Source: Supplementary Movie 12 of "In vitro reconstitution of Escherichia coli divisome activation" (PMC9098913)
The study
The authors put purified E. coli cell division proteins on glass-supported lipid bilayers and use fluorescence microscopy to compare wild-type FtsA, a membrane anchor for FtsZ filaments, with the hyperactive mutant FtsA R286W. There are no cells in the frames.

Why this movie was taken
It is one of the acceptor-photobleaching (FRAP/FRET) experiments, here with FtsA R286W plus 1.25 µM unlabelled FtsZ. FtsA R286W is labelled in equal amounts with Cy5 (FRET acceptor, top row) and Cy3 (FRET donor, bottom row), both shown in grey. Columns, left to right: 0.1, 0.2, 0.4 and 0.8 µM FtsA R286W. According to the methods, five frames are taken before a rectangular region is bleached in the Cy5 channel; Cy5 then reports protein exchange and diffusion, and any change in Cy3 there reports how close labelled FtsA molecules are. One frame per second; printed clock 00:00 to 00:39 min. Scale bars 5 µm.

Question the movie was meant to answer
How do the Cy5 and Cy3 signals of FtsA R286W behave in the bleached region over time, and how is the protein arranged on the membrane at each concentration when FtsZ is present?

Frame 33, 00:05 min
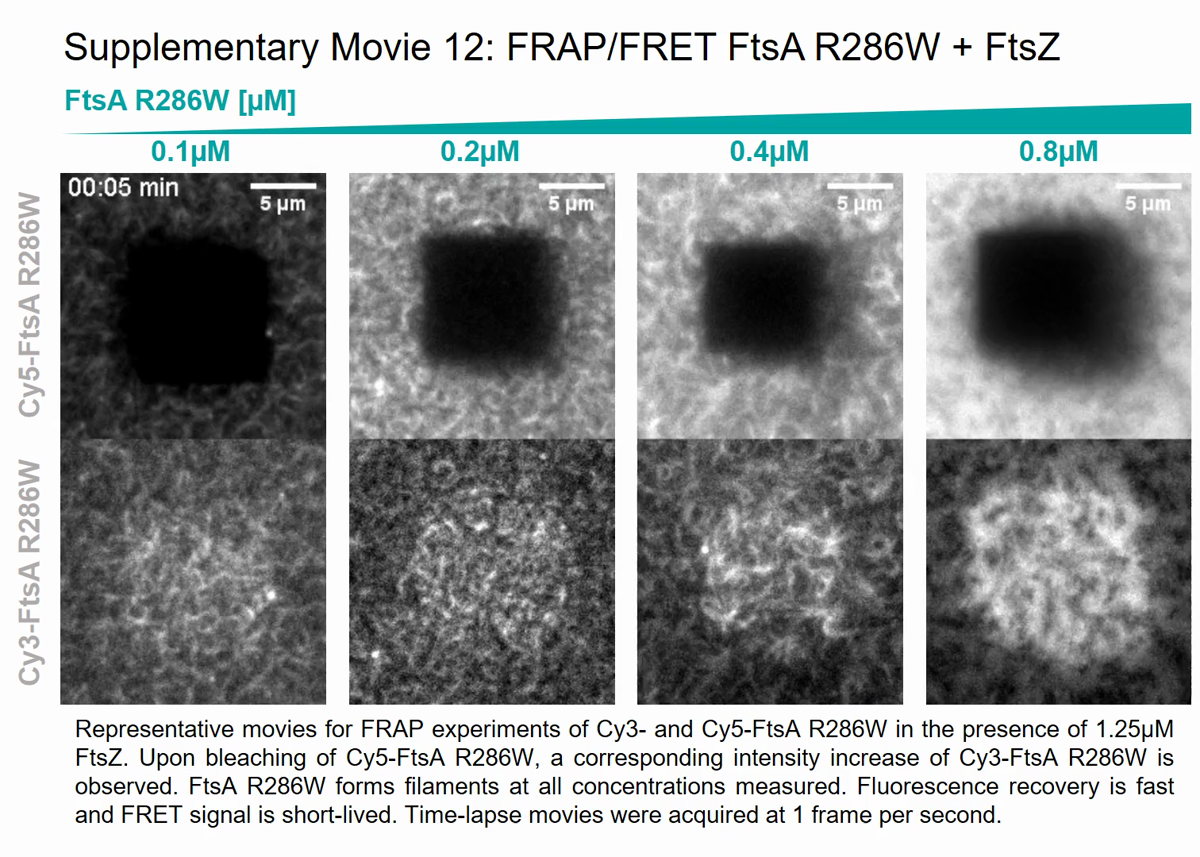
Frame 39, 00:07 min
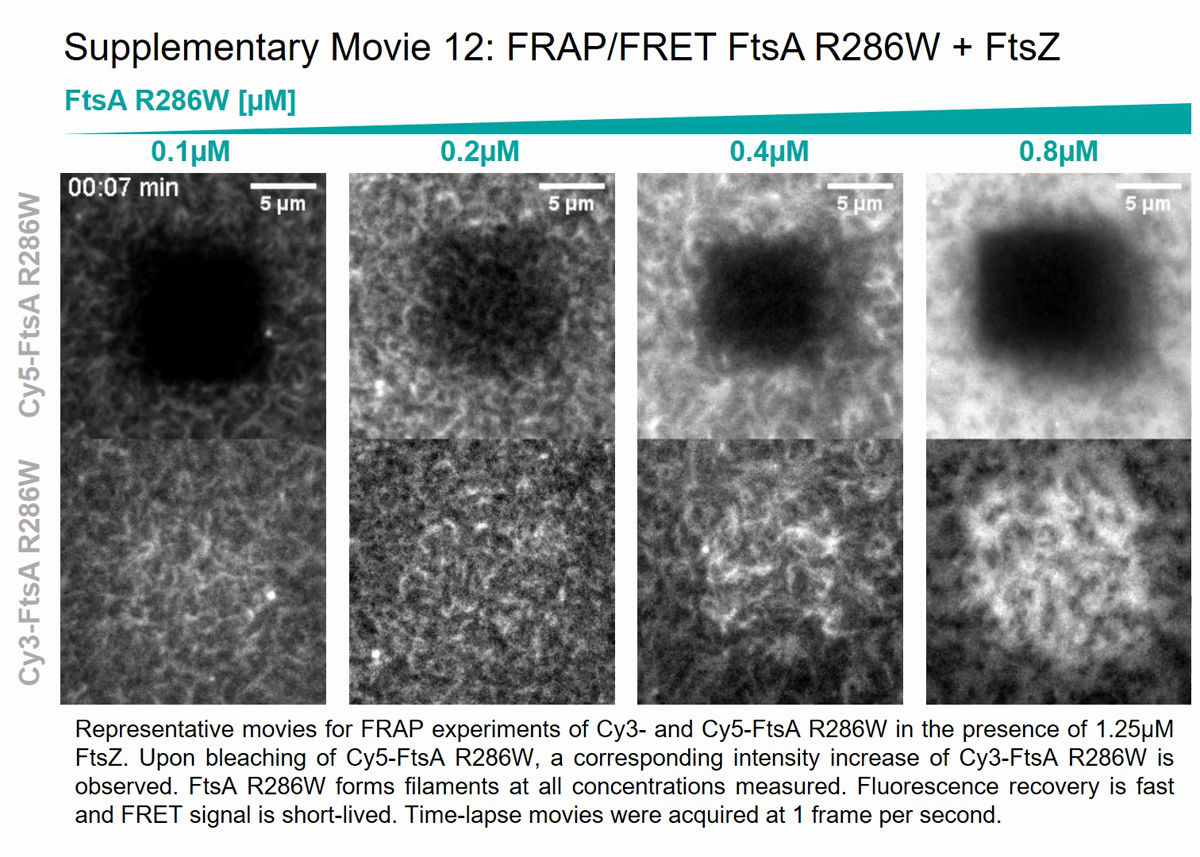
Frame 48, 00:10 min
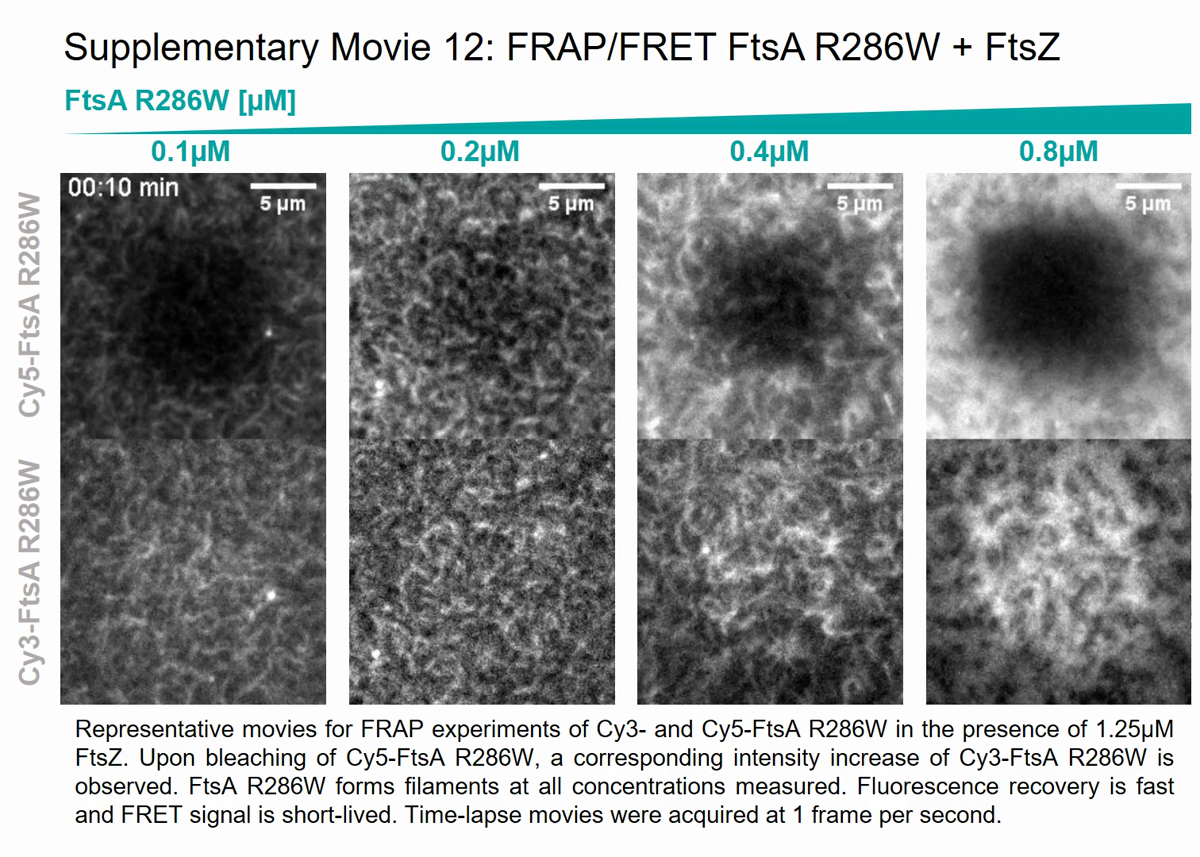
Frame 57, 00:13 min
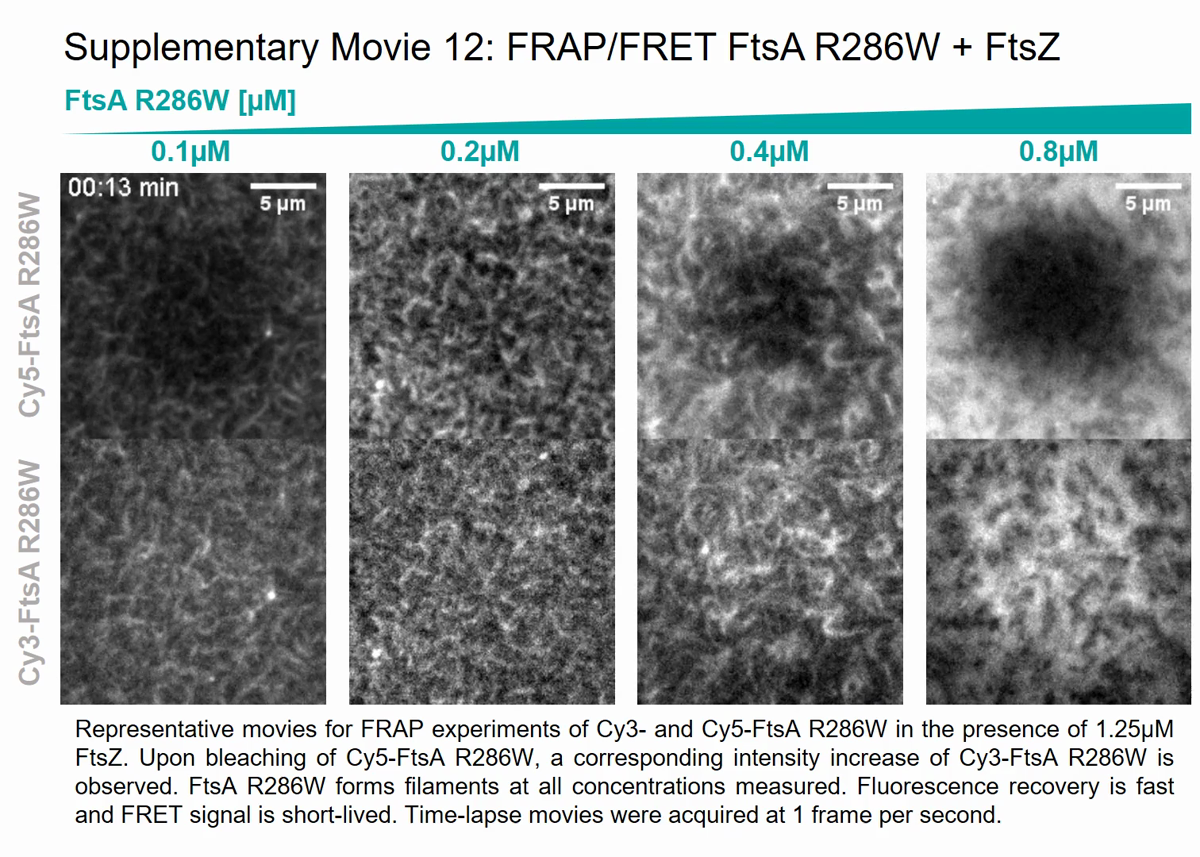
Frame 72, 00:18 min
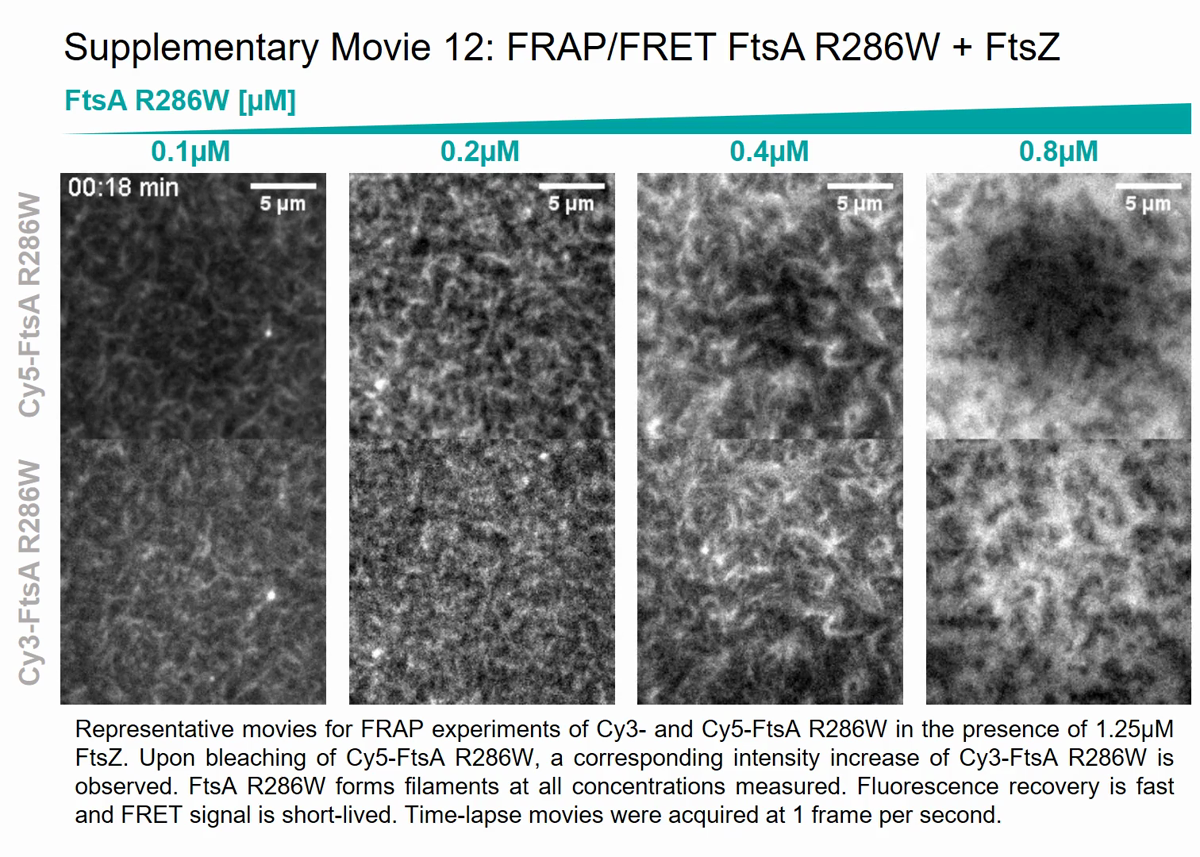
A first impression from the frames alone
At high coverage the haze of returning anchor recovers before the network pattern, suggesting two FtsA R286W pools. Frames: an almost featureless Cy5 signal fills the 0.8 µM patch first (frames 39-57), while Cy3 shows a sharp gapped network there throughout. Strands and gaps appear in Cy5 only from about frame 66 and strengthen to the end. From the notes, the overall level is half back in about 8 s and the network contrast in about 16 s. Established: in FRAP, one well-mixed exchanging population should regain mean level and spatial contrast together. Inference: a loosely held or fast-moving pool exchanges first, while anchors held by FtsZ avidity or FtsA-FtsA contacts in the strands exchange more slowly. Part of the haze could instead be dye in solution, out-of-focus light or nonlinear display.

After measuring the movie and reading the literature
Crowded anchor layer refills before its filament pattern
In the one crowded patch (0.8 µM) filmed, the bacterial division anchor FtsA R286W refilled a bleached square to half its overall level in roughly 7 seconds but needed about 16 seconds for half of its filament pattern, whereas at 0.2 and 0.4 µM the two returned together.

FtsA ties FtsZ filaments to the membrane. Here a square of Cy5-labelled FtsA R286W is bleached and fresh protein replaces it. The first reader saw that at 0.8 µM the patch fills with haze first and regains its network later.

The clear lag rests on one patch, 1 of 1 at 0.8 µM. The movies opened contain no second patch of that condition, and none of the four measurable network patches in three other movies shows it clearly.

The picture is partly misleading. Each frame is stretched between its own darkest and brightest pixel, so when the dark square appears the network fades even in the untouched surround, to a third. I used measures that cancel gain and offset: network contrast inside the patch over that outside, and brightness deficit over outside contrast.

The lag survives. Level is half restored in about 7 s and network contrast in about 14-18 s; across ten other region choices the halves are 4-7 and 12-17 s. All spatial scales agree, and so do edge and core. At 0.2 and 0.4 µM level and contrast return together, with gaps of 0.01 and 0.00 against 0.31. A simulated single pool put through the same stretch and compression shows no lag.

The haze is probably membrane protein: Cy3 dims again with the same 7 s half-time, so returning Cy5 comes within FRET range of Cy3-FtsA. An out-of-focus layer with both dyes is not excluded.

Size speaks against a dramatic reading. Strands exceed gaps by about 15%, and whole strand and gap pixels differ by 1-3 percentage points in recovery. The first reader's refutation test, on total brightness, would nearly be met. Only the strand excess is slow.

The simplest reading is two kinetic fractions in this patch: a quickly renewed layer and a slower strand-held excess. The late start of contrast fits strands sampling the refilled layer, without proving it. That FtsZ avidity or FtsA-FtsA contact holds the slow part is untested.

Elsewhere the evidence is weak. Wild type at 0.2 µM has a gap of 0.11 with an interval touching zero; R286W with FtsN and FtsZ has a small gap of 0.06; permanently attached R286W is inconclusive.

The paper fits one off-rate and one diffusion coefficient per experiment and plots mean curves; I found no strand-resolved recovery in the text and figures I could read. Its Fig. 4f prints a similar-looking diffuse return for attached R286W, not remarked on in the legend. Labile and stable membrane pools are known from FRAP, for instance for dystrophin. This is a new case of a known kind, real in one display-scaled patch and unreplicated.

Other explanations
1. Display stretch plus compression creates the lag. For: the stretch is proven and exaggerates the look. Against: gain-independent ratios keep it, 0.2 and 0.4 µM lack it under similar stretch, the null simulation shows none. The stretch is strongest at 0.8 µM, so the controls are not perfectly matched. About 7%.

2. Solution dye, stray or out-of-focus light. For: the 0.8 µM patch has weak relative contrast (about 3%) and a soft right edge. Against: solution dye should refresh within a frame (established); Cy3 dequenching reverses with the haze; 0.4 µM has an equally soft edge (48 against 47 px) without lag. An out-of-focus layer holding both dyes is not excluded. About 15%.

3. Fast pool excluded from strands, so transient inverse contrast hides the strand signal. Correlation was -0.1 in one frame, but the averaged covariance was not below zero (-0.05, CI -0.41 to 0.36). Still two pools. About 10%.

4. Photodamage making bleached strands sticky, or a local peculiarity of this one patch. For: contrast reaches only about 0.76 at 34 s, and no repeat exists. Against: 0.2 and 0.4 µM recover fully, though bleach doses cannot be compared. About 13%.

5. One well-mixed pool with lateral diffusion. Against: core and edge rings both lag; a locally mixed pool predicts equal fractions. Under 5%.

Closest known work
PMC9098913 (source, opened): nearest. Same experiment; reports fast R286W exchange, slower diffusion with FtsZ, longer residence at 0.8 µM, and recovery by both on/off binding and diffusion. Left as new: network contrast lagging mean level in the 0.8 µM patch.

PMC4601390 (opened, passages; dystrophin in zebrafish muscle): same kind of inference, FRAP revealing labile and stable bound membrane pools plus a diffusing pool. Differs in protein, system and method (modelling of recovery, not pattern contrast against mean level).

PMC7613929 (not opened, abstract in search): FtsA double filaments on FtsN binding; no exchange kinetics in the abstract.

PMC5508204 (not opened, abstract in search): FtsA minirings guide FtsZ on lipid monolayers; no exchange kinetics in the abstract.

Searches 21-23, 25-27 and 30 found no strand-resolved FtsA recovery.

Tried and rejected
An earlier claim that wild type at 0.2 µM repeats the lag was withdrawn: its confidence interval touches zero and a single pool fits as well. His-tagged protein (Movie 16) was tested as a no-exchange case and is inconclusive; its panels also jump in brightness. A first percentile table spanned both panels, redone in a check. Uncorrected contrast rejected because it carries a nearly three-fold display change. A strand/gap scaling by raw surround differences gave a gain of about 0.42 against 0.34; the band-passed gain is 0.32-0.35 in three bands but 0.24 in the coarsest, so absolute level half-times carry a few seconds of uncertainty (about 10 s by the a check scaling). That scaling still puts strands slightly behind gaps. 0.1 µM rejected for clipping; wild type 0.4 and 0.8 µM for lack of network. Selective blur of Cy5 after bleaching was looked for by band and not found.

